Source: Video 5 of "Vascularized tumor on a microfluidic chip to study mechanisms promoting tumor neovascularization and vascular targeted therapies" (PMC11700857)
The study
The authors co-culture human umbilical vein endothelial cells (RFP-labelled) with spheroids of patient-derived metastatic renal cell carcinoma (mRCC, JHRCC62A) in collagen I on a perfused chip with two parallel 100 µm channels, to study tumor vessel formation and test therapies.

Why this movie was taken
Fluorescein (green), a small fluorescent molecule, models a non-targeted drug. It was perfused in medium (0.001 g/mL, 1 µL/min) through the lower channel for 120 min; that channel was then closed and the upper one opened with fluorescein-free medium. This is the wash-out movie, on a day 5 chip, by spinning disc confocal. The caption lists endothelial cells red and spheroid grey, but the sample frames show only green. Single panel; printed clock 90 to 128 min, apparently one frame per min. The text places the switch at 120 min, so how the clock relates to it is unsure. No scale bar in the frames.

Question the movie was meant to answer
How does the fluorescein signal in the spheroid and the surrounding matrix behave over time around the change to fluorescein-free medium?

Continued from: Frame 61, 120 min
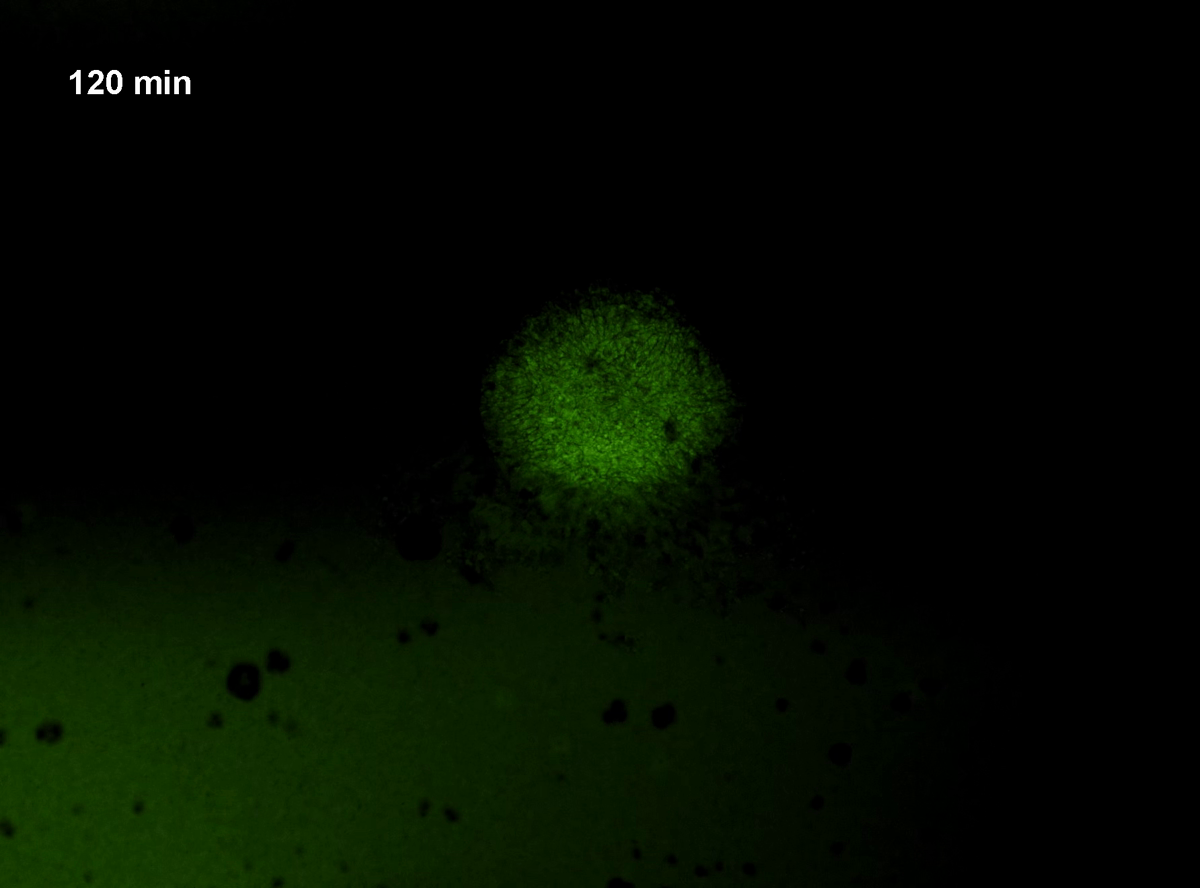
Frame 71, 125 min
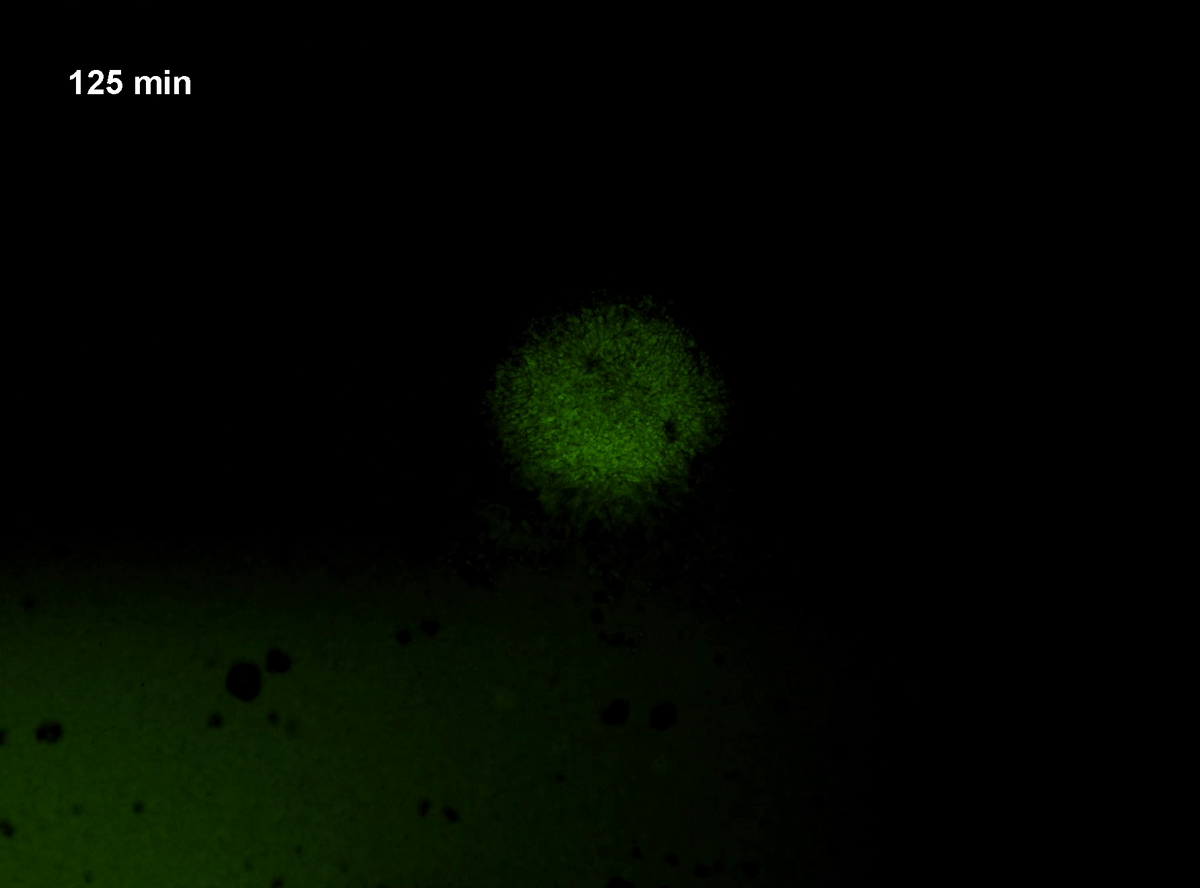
The gel keeps losing fluorescein after the apparent restart of flow, and the whole reservoir is now draining. The front on the dye-rich flank retreats from the tumor mostly before 123 min, then slows, while the dye-poor side keeps clearing back toward the dye-rich end. The deeper gel dims faster than it did before 120 min, so the later retreat may partly be fading dye dropping below the display floor. Clearance along as well as away from the tumor suggests interstitial flow that is uneven or oblique to the channels, with diffusion contributing.

The core loses about a quarter of its signal in five minutes, and its signal draws in at the rim, including the lower pole, where the loss is about two fifths. Its internal gaps stay in place, so the spheroid itself is probably not shrinking; outer layers probably release dye first because their escape path is shortest. The center still outshines the nearby gel, leaving slow release of loaded dye as the best reading, since the spheroid was dark before loading. The patches in the lower fringe have nearly faded but remain brighter than the emptied gel, so some invading cells or trapped pockets probably hold dye slightly longer than collagen and less well than the core.

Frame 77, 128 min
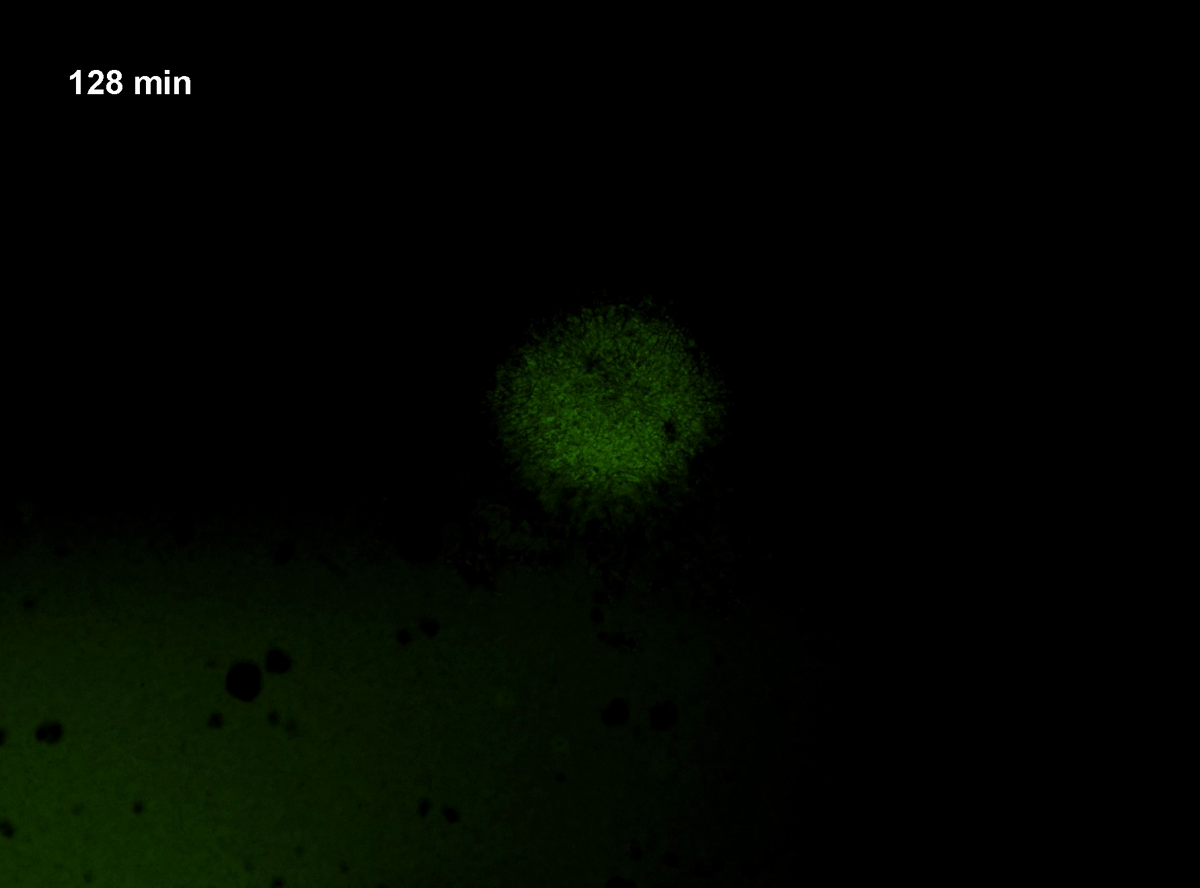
The collagen's dye front reverses a second time, though far less than before, so the flow that opposes dye spread probably weakened again. After little change at 126 min, faint dye creeps back toward the tumor on the dye-rich flank at 127 and 128 min, by about a tenth of a spheroid diameter, revealing dark, dye-excluding outlines in gel that had looked empty. The reservoir's brightest part dims meanwhile and its far end keeps clearing, so dye is redistributing down a flattening gradient rather than being resupplied. A repeat of the 110 min reversal makes a one-off blockage less likely and favors intermittent flow, as does dye retreating and returning during loading in the companion movie, although neither flow nor pump is visible.

The core loses about another sixth of its signal in three minutes, shows no gain from this reversal and remains brighter than the gel, its lower pole still strongest. Over the movie, matrix dye responds within minutes to changing transport, while tumor signal declines slowly to roughly a quarter of its starting value, consistent with gradual dye release; any autofluorescent share should be small, because the spheroid was dark before loading. In the lower fringe, faint patches persist, but returning dye now makes it harder to tell how much those cells retain.

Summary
Fluorescein, a small molecule, crosses collagen readily, so its distribution reflects exchange between the perfused channels, gel and tumor. At 90 min dye fills most of the gel, most strongly on the lower flank where it entered, and the compact renal carcinoma core outshines the gel beside it. A dark band above the spheroid already marks the probable sink. It deepens at 92–100 min, draining dye from both sides, and by 105 min clearance reaches down the tumor's flanks. Dye then creeps back toward the tumor at 110–115 min, by about half a spheroid diameter, retreats from 118 min, and faintly returns at 127–128 min. These reversals suggest unsteady interstitial flow superimposed on diffusion, though neither flow nor pump is visible.

The core's center barely dims at first while its sink-facing rim already fades. Loss then spreads through the sink-facing half (100–105 min) and around the whole rim (120–128 min). The core never visibly reloads. At 128 min it keeps roughly a quarter of its starting signal and still outshines the nearby gel, and the lower reservoir still holds dye.

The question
The movie answers it largely. Matrix signal falls quickly but unevenly, clearing first beside the upper side of the tumor and persisting on the lower flank (90, 95 and 110 min). Beside the tumor's upper side it halves within about two minutes of the first frame; even the lower reservoir halves by about 101 min, whereas the core halves only by about 114 min. The frames therefore show slower wash-out from tumor than from gel. They do not show the switch itself. The companion loading movie of the same spheroid starts dye-free at 0 min and ends dye-filled at 88 min, without the dark band, so on the printed clock the switch probably fell between 88 and 90 min. Nothing at 120 min looks like a first change of medium, and the text's 120 min remains unexplained. The loading movie shows no visible core signal before dye arrives, so autofluorescence is probably minor. Display saturation at 90 min, a dark display floor and possible bleaching prevent calibrated rates or retained fractions.

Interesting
1. The core stays bright in nearly cleared gel and fades from its exposed edges inward. It also filled slowly, mostly from its edges, over tens of minutes, and looked brighter than all the gel beside it only after that gel began to lose dye. Slow exchange through packed tissue may thus explain most of the contrast, with binding or uptake possible. In brain tissue, fluorescein is moved by organic anion transporting polypeptides (PMC11513102), and renal carcinoma cells might use similar carriers. I am confident that most of the signal is exchangeable dye, less so about where it sits. Photobleaching recovery inside the core and wash-out with probenecid would separate trapped, carrier-moved and freely diffusing dye.

2. The dye front reverses twice (110–115 and, much more weakly, 127–128 min) while the core continues to fade, and dye also retreated and returned during loading. Pulsed interstitial flow could briefly re-expose invading cells to drug. Confidence is high for the first reversal, moderate for the second, low for their cause. Pressure recordings, tracer beads and steady versus deliberately interrupted pumping would test this.

3. Invading cells contrast weakly or appear dark, and scattered rounded bodies in the gel also exclude dye, unlike the bright core. A few fringe patches nevertheless outlast the gel around them. Packing or cell state may govern retention, although core thickness could exaggerate the difference. Confidence is low, and the rounded bodies could be cells or voids. Membrane, nuclear and endothelial markers with depth-resolved dye measurements would test it.

